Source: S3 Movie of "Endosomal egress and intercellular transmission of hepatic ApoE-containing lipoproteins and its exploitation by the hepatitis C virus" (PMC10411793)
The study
The authors tag apolipoprotein E (ApoE) with fluorescent proteins in human hepatoma cells (Huh7-Lunet) and use live imaging and electron microscopy to study how it moves through and leaves the cell, with and without hepatitis C virus components.

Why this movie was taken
It is part of the work on uninfected, untreated cells. The cell expresses ApoE-mTurquoise2 (shown green) and CD63-pHluorin (shown magenta). CD63 is a marker of late endosomes and their internal vesicles. The pHluorin is pH-sensitive: quenched in acidic endosomes, fluorescent when exposed to neutral pH. The medium was kept at pH 7.4. Live spinning-disk confocal, focused at the plasma membrane using its basal CD63-pHluorin signal. One panel; the view is a whole cell at first (scale bar 10 µm) and a close-up of a small area later (scale bar 0.5 µm), so the change of size is magnification. Frames 3.14 s apart, printed clock 0 to 200.96 s.

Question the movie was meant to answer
Does the CD63-pHluorin signal change over time, where, and how does any change relate to the ApoE signal?

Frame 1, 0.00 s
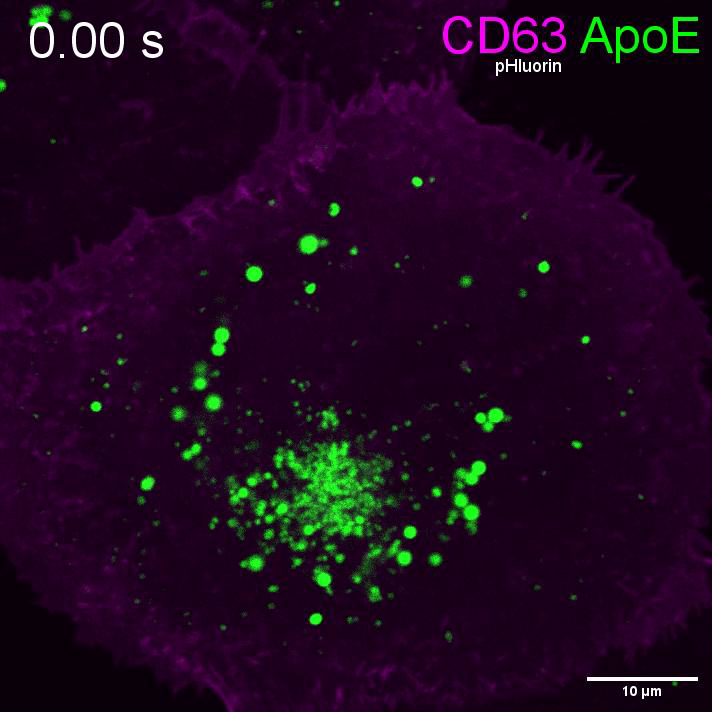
This hepatoma cell makes ApoE, a lipid-carrying protein that liver cells export on lipoproteins. ApoE normally passes from ER to Golgi and into secretory carriers, but some can also enter late endosomes, whose inner membrane buds off into CD63-rich intraluminal vesicles. If such an endosome fuses with the plasma membrane, those vesicles leave as exosomes, perhaps together with ApoE. CD63-pHluorin tests for this: it is dark in an acidic lumen and should light up abruptly when a fusion pore opens to the pH 7.4 medium. mTurquoise2 is known to tolerate acid, so ApoE should stay visible beforehand.

At the start the cell is well spread, and CD63 reports only its resting surface pool, a faint sheet that is stronger along the spiky edges and the border with its neighbour. No localized CD63 burst stands out, so there is no evidence yet of an endosome opening. ApoE is concentrated in a dense cluster of small puncta, probably around the Golgi and pericentriolar endosomes, with rounder bodies up to about 1.5 µm around it and sparse small puncta reaching the periphery. The absence of CD63 signal on these structures does not mean that they lack CD63, since acid would hide it; which of them are late endosomes cannot yet be told.

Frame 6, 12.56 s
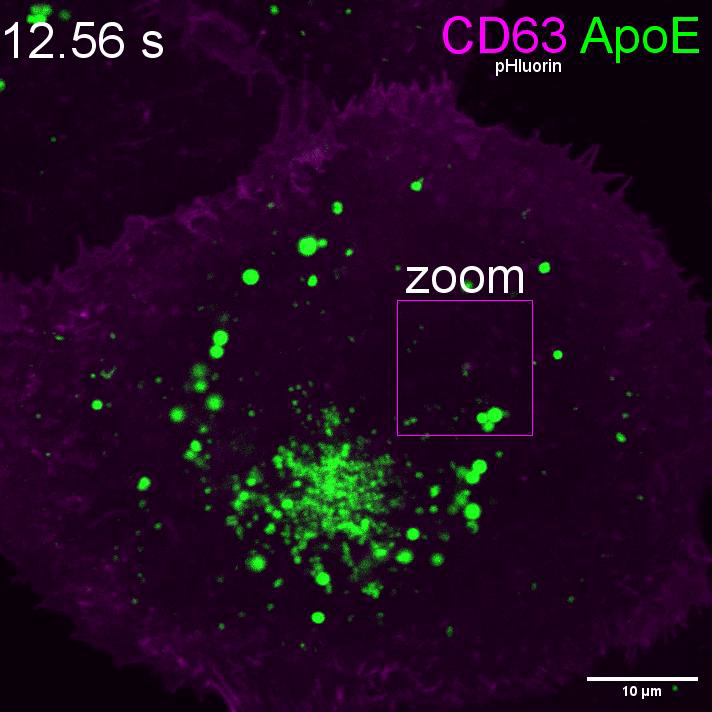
The cell is still trafficking ApoE without any visible opening of a CD63 endosome: surface CD63 stays at its resting level, with no new focal burst over the 12.56 s. The carriers behave differently by size. Most large ApoE bodies shift only a few tenths of a micrometre, as if tethered or held back by the crowded cytoplasm. One peripheral punctum stays put for about 6 s, then runs nearly 3 µm toward the central cluster at about 0.4-0.5 µm/s. Such a pause and directed run fits microtubule transport, probably by dynein, better than diffusion. Another small punctum, if tracked correctly, moves about 4 µm outward, so ApoE traffic probably runs both ways.

The area chosen for magnification holds a dim, nearly stationary ApoE spot with a trace of CD63 signal. This was already there at the start, a small exception to my earlier note. It has not clearly brightened, so it could be a weakly unquenched endosome or overlap with surface CD63, and is not evidence of fusion.

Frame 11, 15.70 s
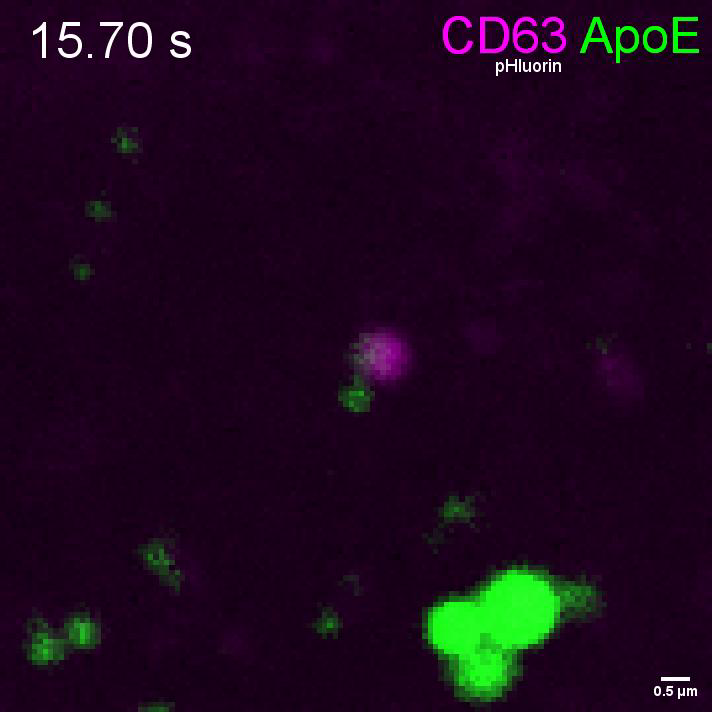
One CD63-positive compartment now looks less quenched than it did 3 s ago. The weak trace noted beside the dim ApoE spot has become a distinct round CD63 focus about 1 µm across, nearly three times brighter than before at matched magnification, while nearby surface CD63 stays low. This may be the first sign of a late endosome opening to the neutral medium: an open pore would let protons escape and unquench pHluorin within seconds. The rise is still modest, and partial neutralization without fusion, or an endosome moving into focus, would look similar.

ApoE overlaps the focus. It seems to sit on one side, but the ApoE and CD63 images are displaced by about 0.2 µm in that same direction, so most of the offset is optical and ApoE could lie inside the endosome. A second small ApoE punctum lies about 0.9 µm away. The much brighter ApoE bodies nearby show almost no CD63 signal, so abundant ApoE does not by itself mark a compartment that is unquenching. They may lack CD63, but in another movie of this study, where CD63 carries mCherry, most ApoE bodies are CD63-positive, so acid quenching is more likely.

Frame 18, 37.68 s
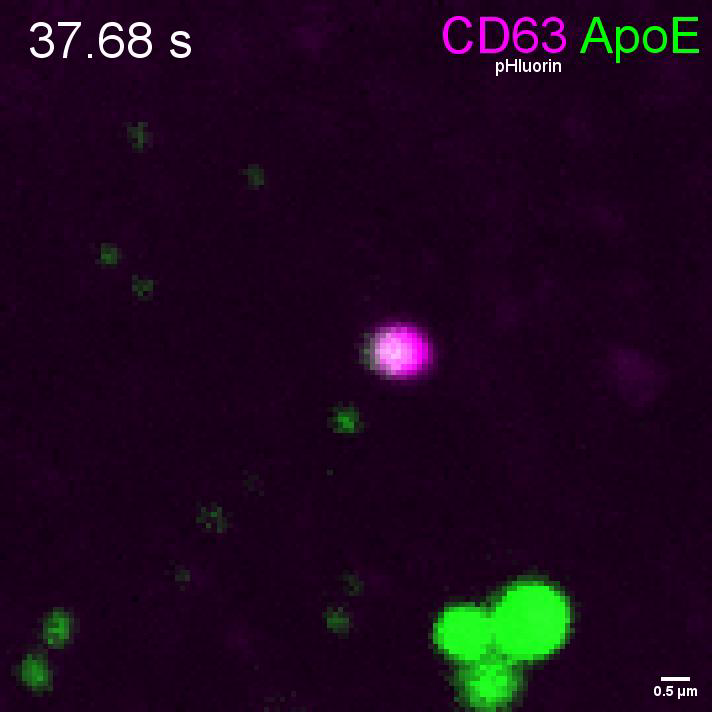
The CD63 endosome has most likely fused with the plasma membrane, opening its acidic lumen to the pH 7.4 medium. Its pHluorin rose only by about a third until 18.84 s, then sharply by 21.98 s, brightened further by about 28 s and stayed high, at the limit of the display. The weak earlier signal was probably partial neutralization or a narrow pore; neutralization without fusion, for instance by merging with a neutral vesicle, is less likely but not excluded (PMC5839777). CD63 remains a compact spot without visibly spreading into the surrounding membrane, as expected if much of it sits on intraluminal vesicles still held at the opening.

ApoE brightens at the same spot, roughly threefold between 15.70 and 28 s, and once the optical offset is allowed for it fills most of the CD63 spot, suggesting that this endosome carries ApoE with its vesicles. Bleed-through from pHluorin looks too weak to explain most of this, and mTurquoise2 hardly responds to endosomal acid (half-quenched only near pH 3.1, PMC3487735). The endosome therefore probably also moved up into the focal plane as it reached the membrane, which would add to the CD63 rise. The neighbouring ApoE punctum moved from about 0.9 to 1.5 µm away, so it was a separate carrier. The large ApoE bodies stay CD63-dark, so the opening is local. Release of ApoE is not yet visible.

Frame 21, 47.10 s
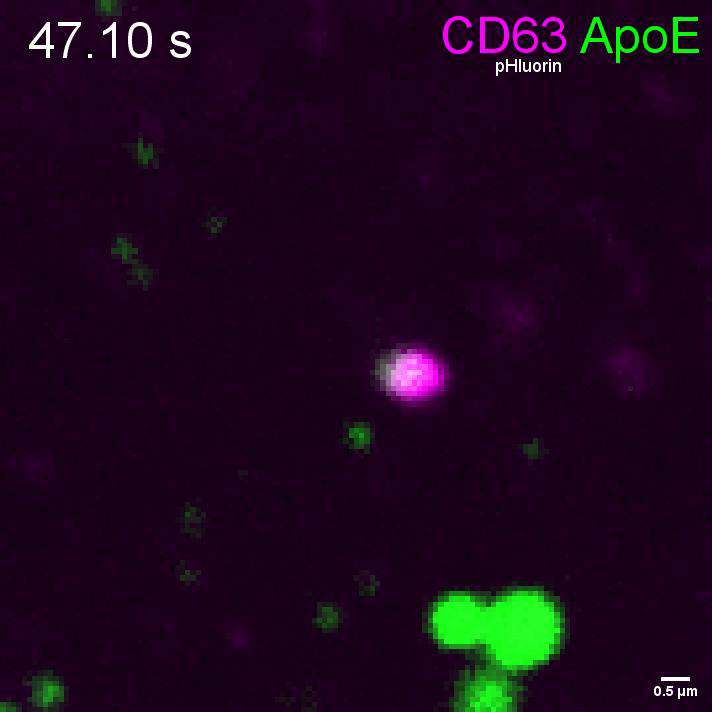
The opened CD63 endosome keeps its contents in place: its pHluorin stays bright and compact, so the lumen has remained near neutral with no visible dispersal of CD63 about 25 s after the sharp rise. Held intraluminal vesicles would explain this, although fluorescence alone does not show that the pore is still open. In HeLa cells too, CD63-pHluorin fusion signals persist, on average for about 107 s (PMC5839777).

The ApoE and CD63 of the focus move together by almost 0.5 µm, fastest in the last 3 s, and stay superimposed apart from the optical offset. This favours one physical unit over a passing ApoE carrier, though an attached carrier remains possible. The neighbouring ApoE punctum shifts similarly while the large bodies do not, so the surrounding cortex may be moving locally; a neutralized endosome still inside the cell could also move this way.

A faint ApoE punctum appears about 2.5 µm away, more likely a carrier entering focus than released cargo, since ApoE at the focus shows no clear loss. Two large ApoE bodies separate slightly and touch again without merging, still CD63-dark.

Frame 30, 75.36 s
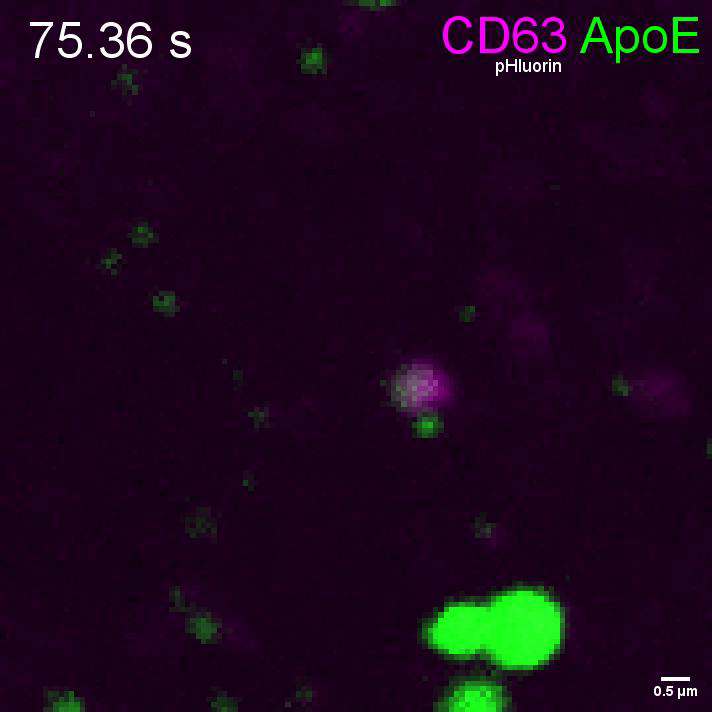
The opened endosome loses most of its CD63 signal after staying bright for about 40 s. The pHluorin is nearly steady through 62.80 s, starts to fall by 65.94 s and then drops in similar steps, reaching about half by 72.22 s and 40% by 75.36 s. A decline spread over about 10 s, too fast for bleaching alone, fits pore closure with re-acidification or piecemeal loss of intraluminal vesicles better than one burst of exosomes into the medium. A shift out of focus could contribute. No CD63 spreads visibly into the surrounding membrane.

ApoE falls less, by about 40%, and remains at the focus. Since acid should hardly dim mTurquoise2, re-acidification explains the larger CD63 loss, while the ApoE loss could be some release or the endosome moving partly out of the focal plane.

The neighbouring ApoE punctum reaches the endosome at 69.08 s, while CD63 is already fading, and is still beside it, about 0.7 µm from its centre, at 75.36 s. It can be followed from its earlier position, so it is an arriving carrier rather than expelled cargo. The large ApoE bodies remain CD63-dark.

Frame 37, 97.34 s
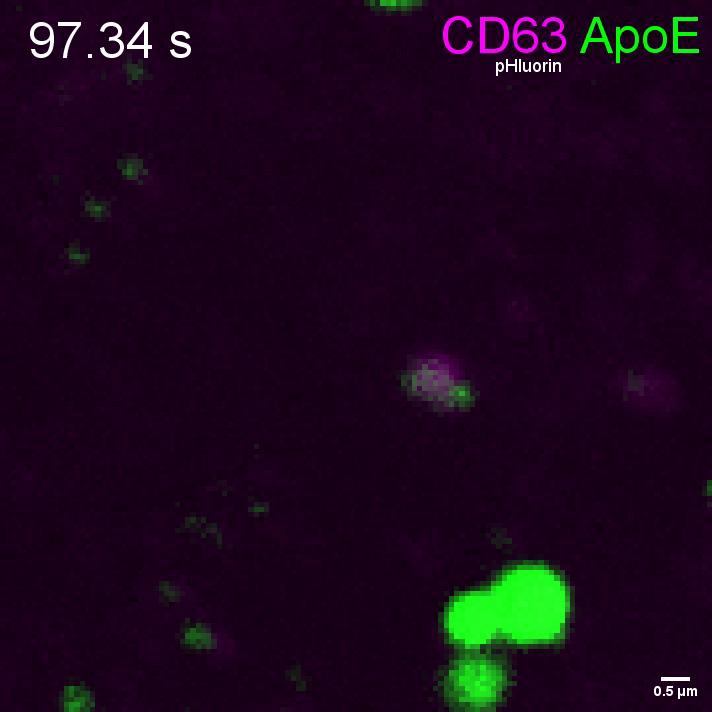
The opened endosome regains part of its CD63 signal and then fades again. The pHluorin is low at 78.50 s, roughly doubles by 84.78 s, then falls through 91 s to its dimmest point since opening at 97.34 s. Some CD63 must therefore have stayed behind after the first fading. A pore that narrows and reopens, letting the lumen re-acidify and neutralize, could explain the rebound, with slow vesicle loss or resealing behind the final decline. Movement through the focal plane probably contributes, because the endosome's ApoE also brightens by about a third, more than bleed-through should give; but ApoE changes less than CD63 both on the way up and on the way down, which favours a pH change as the main cause.

ApoE remains at the focus as CD63 fades, so complete release is not supported. The neighbouring ApoE punctum travels about 0.9 µm around the endosome in 3 s, then stays against it for at least 15 s, suggesting tethering; fusion is not evident, since it remains distinct.

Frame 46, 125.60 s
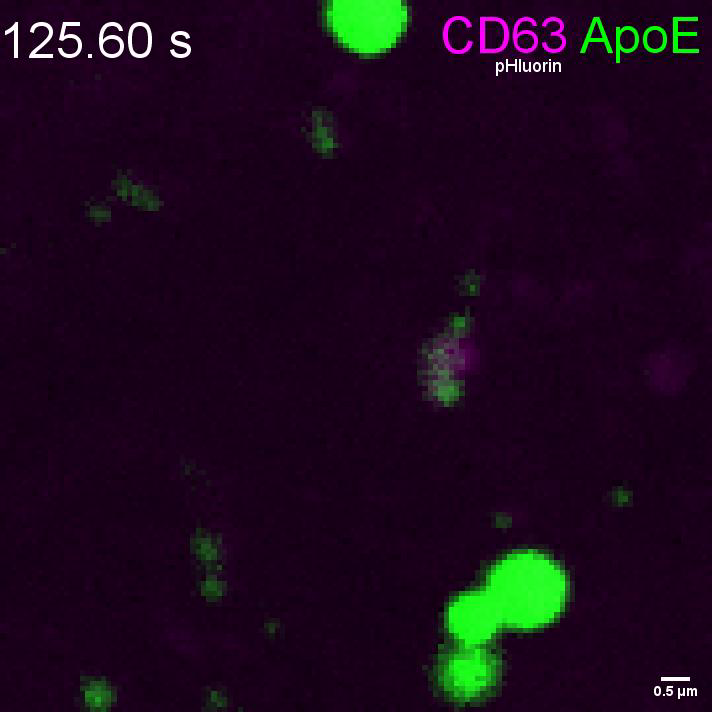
The CD63 endosome flares a second time, so the fading at 97 s was not its final loss of signal. The pHluorin stays low through 106.76 s, doubles by 109.90 s, is still raised at 116.18 s, then falls until it is weak again at 125.60 s. A jump within about 3 s suits renewed neutralization, probably a pore that reopens after partial resealing and re-acidification. Movement through focus is less convincing, since ApoE in the endosome rises only by about a quarter and the ApoE punctum held against it changes little, but it is not excluded.

ApoE persists in the body of the endosome as CD63 dims, so much of its ApoE is probably still held there. One small ApoE punctum appears beside it at 113.04 s, just after the jump, and a second by 116.18 s; they stay within about 1.5 µm, and one comes to rest against the endosome by 125.60 s. They could be released particles, but lingering nearby fits intracellular carriers better, and no exit from the endosome is seen. The faint CD63 patch several micrometres away never flares, and the large ApoE bodies remain CD63-dark.

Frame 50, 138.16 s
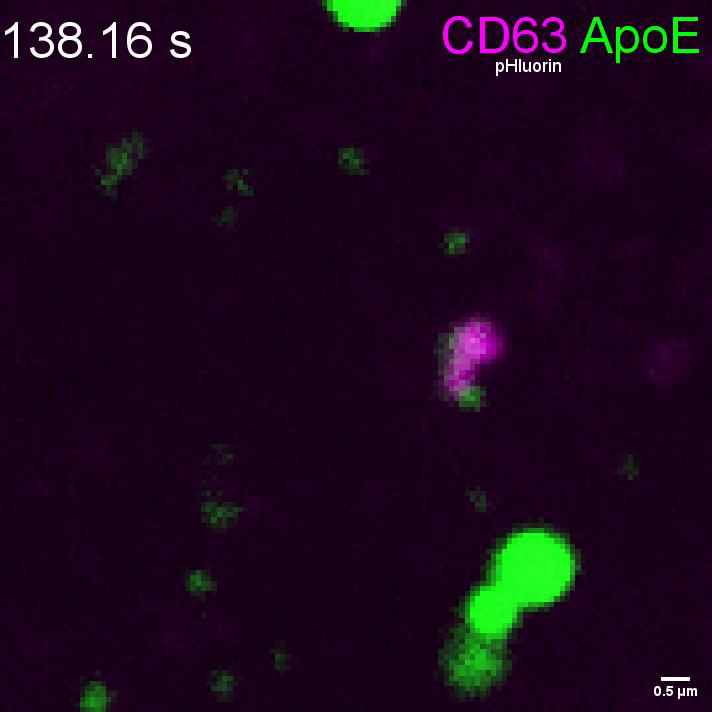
The CD63 endosome is neutralizing a third time, so much of its CD63 had been hidden in acid rather than lost. Its pHluorin stays low at 128.74 s, rises by 131.88 s, is bright by 135.02 s and holds at 138.16 s. Repeated dimming and recovery fits a pore that closes and reopens better than progressive vesicle release, although separate fusions of adjoining endosomes are possible. Focus drift is a weak explanation: CD63 rises nearly threefold while ApoE in the same endosome brightens only by about a quarter, and the distant faint CD63 patch barely changes, although one large ApoE body dims.

CD63 brightens along most of the ApoE-containing body by 131.88 s, most strongly at one end, giving a bent structure about 1.5 µm long with a rounded head and a narrower tail. This strengthens the case that CD63 and ApoE share connected or tightly packed compartments.

ApoE remains in the body and in the attached punctum, so complete release is unsupported. Another ApoE punctum had already moved about 0.8 µm farther away by 128.74 s, before the flare, and then stayed nearby, so it is probably a separate carrier rather than cargo expelled by this opening.

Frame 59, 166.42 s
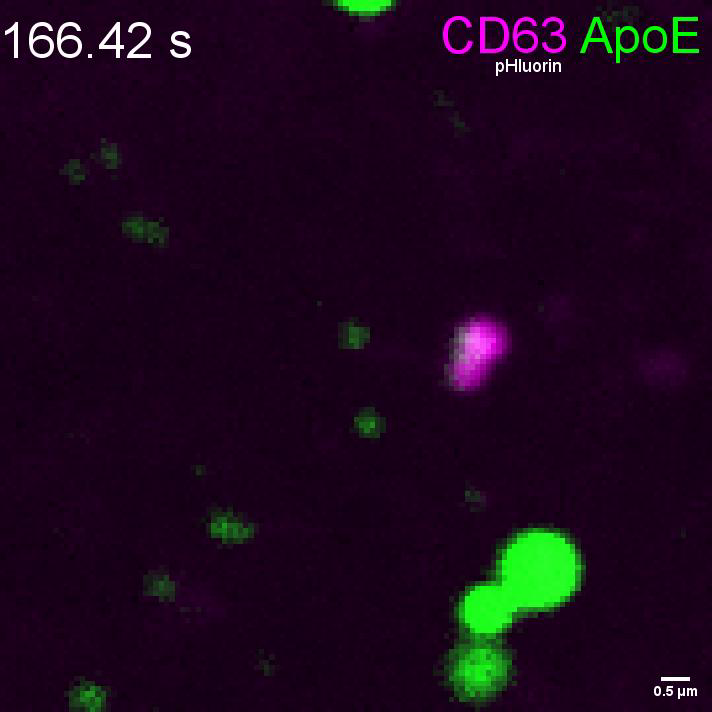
The third opening lasts longer than the second flare: the endosome keeps its CD63-pHluorin bright through 166.42 s, over 30 s after this rise, so its lumen has stayed near neutral, probably with its vesicles still held at the opening. ApoE still overlaps it, with no clear sign of complete release. CD63 is almost as bright as in the first opening but ApoE is about a third weaker, so some ApoE may have left or now lie out of focus.

The ApoE punctum held against the endosome finally leaves. It stays attached through 147.58 s and sits at the tip of a narrow CD63 tail at 153.86-160.14 s. At 163.28 s it has begun to pull away, with only a faint ApoE strand reaching back toward the tail, and by 166.42 s a clear gap separates it by about 1.8 µm from the now shorter, blunter tail. Fission from an endosomal tubule, or motor pulling on a tethered carrier, could explain this. The punctum carries no visible CD63, however, and a free particle in the medium should diffuse away faster, so this is not clear secretion.

Another ApoE punctum appears beyond the tail at 153.86 s, then apparently moves about 2 µm in 3 s, toward other carriers. That speed suits microtubule transport, but its origin is unresolved.

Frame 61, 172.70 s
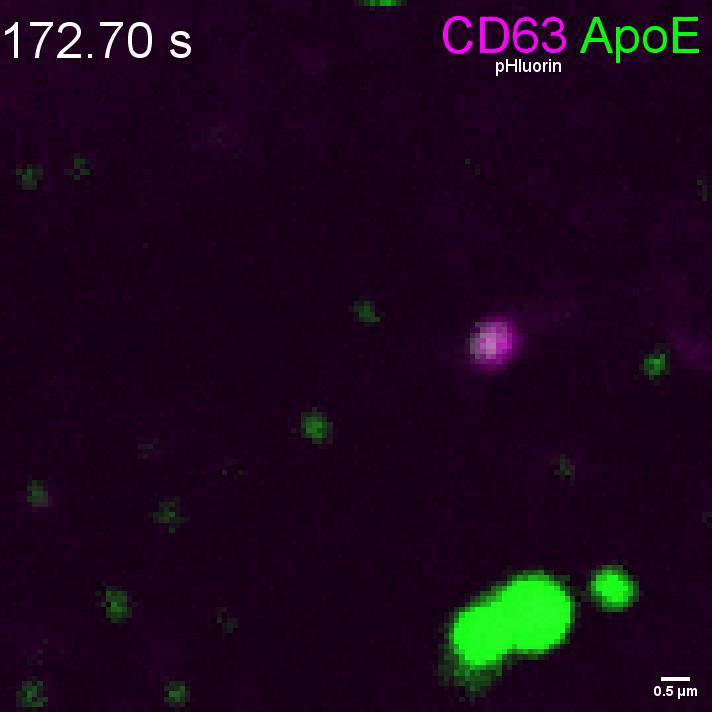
The endosome looks dimmer and shorter, but this step cannot be read as its own behaviour alone, because the whole scene jumps between 169.56 and 172.70 s. The fine CD63 pattern of the cell surface, which elsewhere is largely retained from one frame to the next, is completely replaced. The large ApoE bodies move by roughly 0.4-0.75 µm, the dimmest of them partly disappears and another bright ApoE body is suddenly beside them. An abrupt refocus or cell movement, or missing time in the recording, would explain this.

Across the jump CD63-pHluorin, still strong at 169.56 s, falls to about half and its tail is gone, leaving a round spot about 0.8 µm across; ApoE at the same spot falls by about 30%. Both losing signal suits a change of focal plane, though re-acidification behind a narrowing pore or loss of some vesicles could be added to it. ApoE still overlaps the remaining CD63, so complete release remains unsupported, and the large ApoE bodies stay CD63-dark.

The ApoE punctum that left the tail moves about 1 µm farther by 169.56 s. After the jump a similar compact spot lies only about 0.4 µm from there, probably the same one, which suits a carrier inside the cell better than a free particle.

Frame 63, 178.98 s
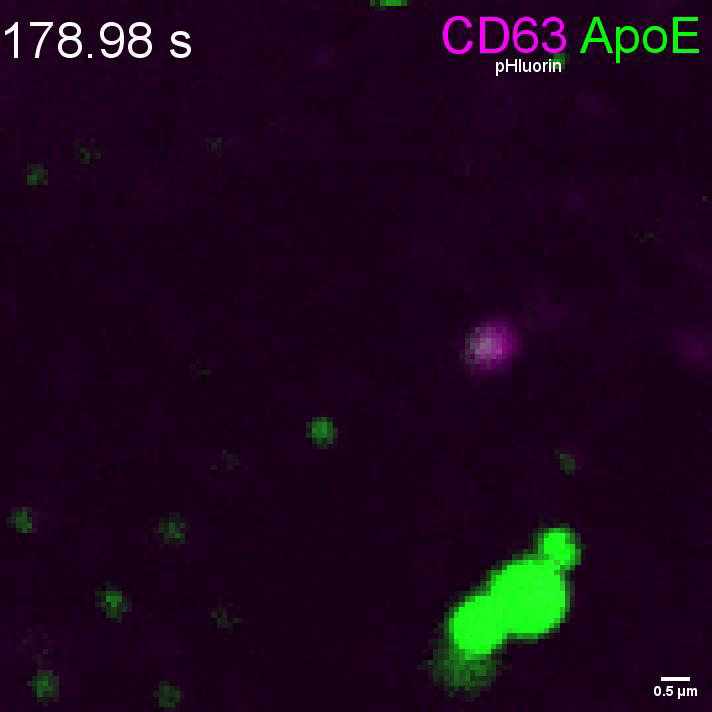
The endosome's third bright phase keeps winding down slowly in a field that is now steady: its CD63-pHluorin fades by about a quarter from 172.70 to 178.98 s but remains as a compact spot. Gradual re-acidification behind a narrowing or closed pore fits this, as does slow vesicle loss. The endosome moves less than about 0.1 µm and several ApoE carriers nearby stay similarly bright, so a general focus shift is less likely. ApoE still overlaps it, slightly dimmer, with no clear release. A very faint CD63 haze lies on the side opposite the former tail, where weak CD63 was already present before, so it is probably surface membrane rather than a remnant of the tail.

The newly seen large ApoE body docks onto its neighbours by 175.84 s, then swings about 0.7 µm along their surface and remains a distinct lobe. This suggests tethering rather than completed fusion, although saturation would hide content exchange. All three stay CD63-dark.

One small ApoE punctum, if correctly linked, runs about 5.6 µm in a nearly straight line, at roughly 0.6 then 1.2 µm/s, probably motor-driven. By contrast, the punctum that probably left the tail stays bright and almost still, about 3 µm from the endosome, as a parked carrier would.

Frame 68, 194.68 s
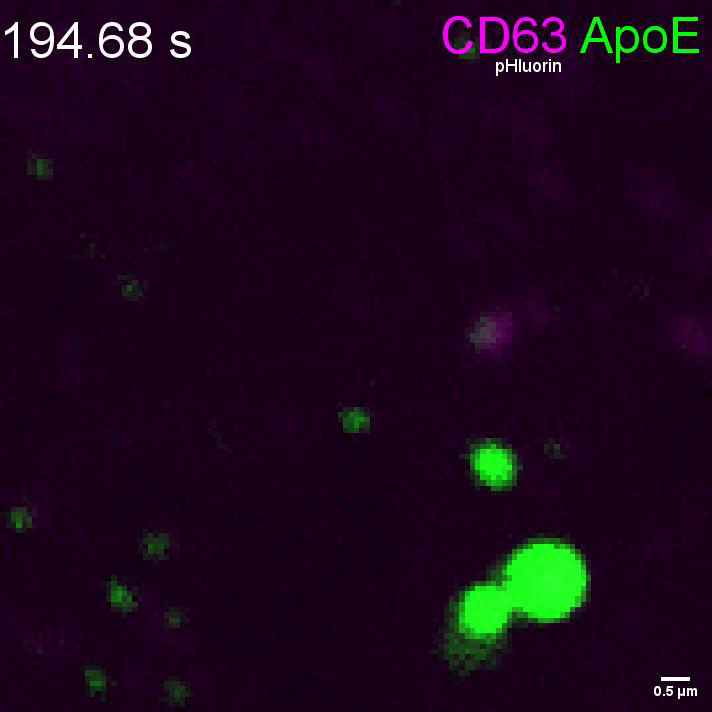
The endosome's third bright phase is ending as a slow fade with no fourth flare. CD63-pHluorin declines through successive frames from 178.98 to 194.68 s to about half, leaving a weak patch, while the distant faint CD63 patch persists, so bleaching or a general focus shift is unlikely to be the main cause. A mostly closed pore with gradual re-acidification, or slow vesicle loss, would fit. ApoE fades too, by about a third, and is now more prominent relative to CD63. Acid should hardly dim mTurquoise2 and bleed-through is too weak to account for all of it, so re-acidification alone is not enough: some ApoE is probably being lost, or the endosome is sinking out of the focal plane. Some ApoE is still retained.

The recently docked ApoE body detaches. It still touches its larger neighbour at 182.12 s, is separate by 185.26 s, then moves steadily at about 0.1 µm/s, confirming that their contact was tethering rather than completed fusion. It heads toward the CD63 endosome but remains over 2 µm away and CD63-dark. The other two bodies stay in contact. The small punctum that probably left the tail remains visible and drifts about 0.6 µm back toward the endosome.

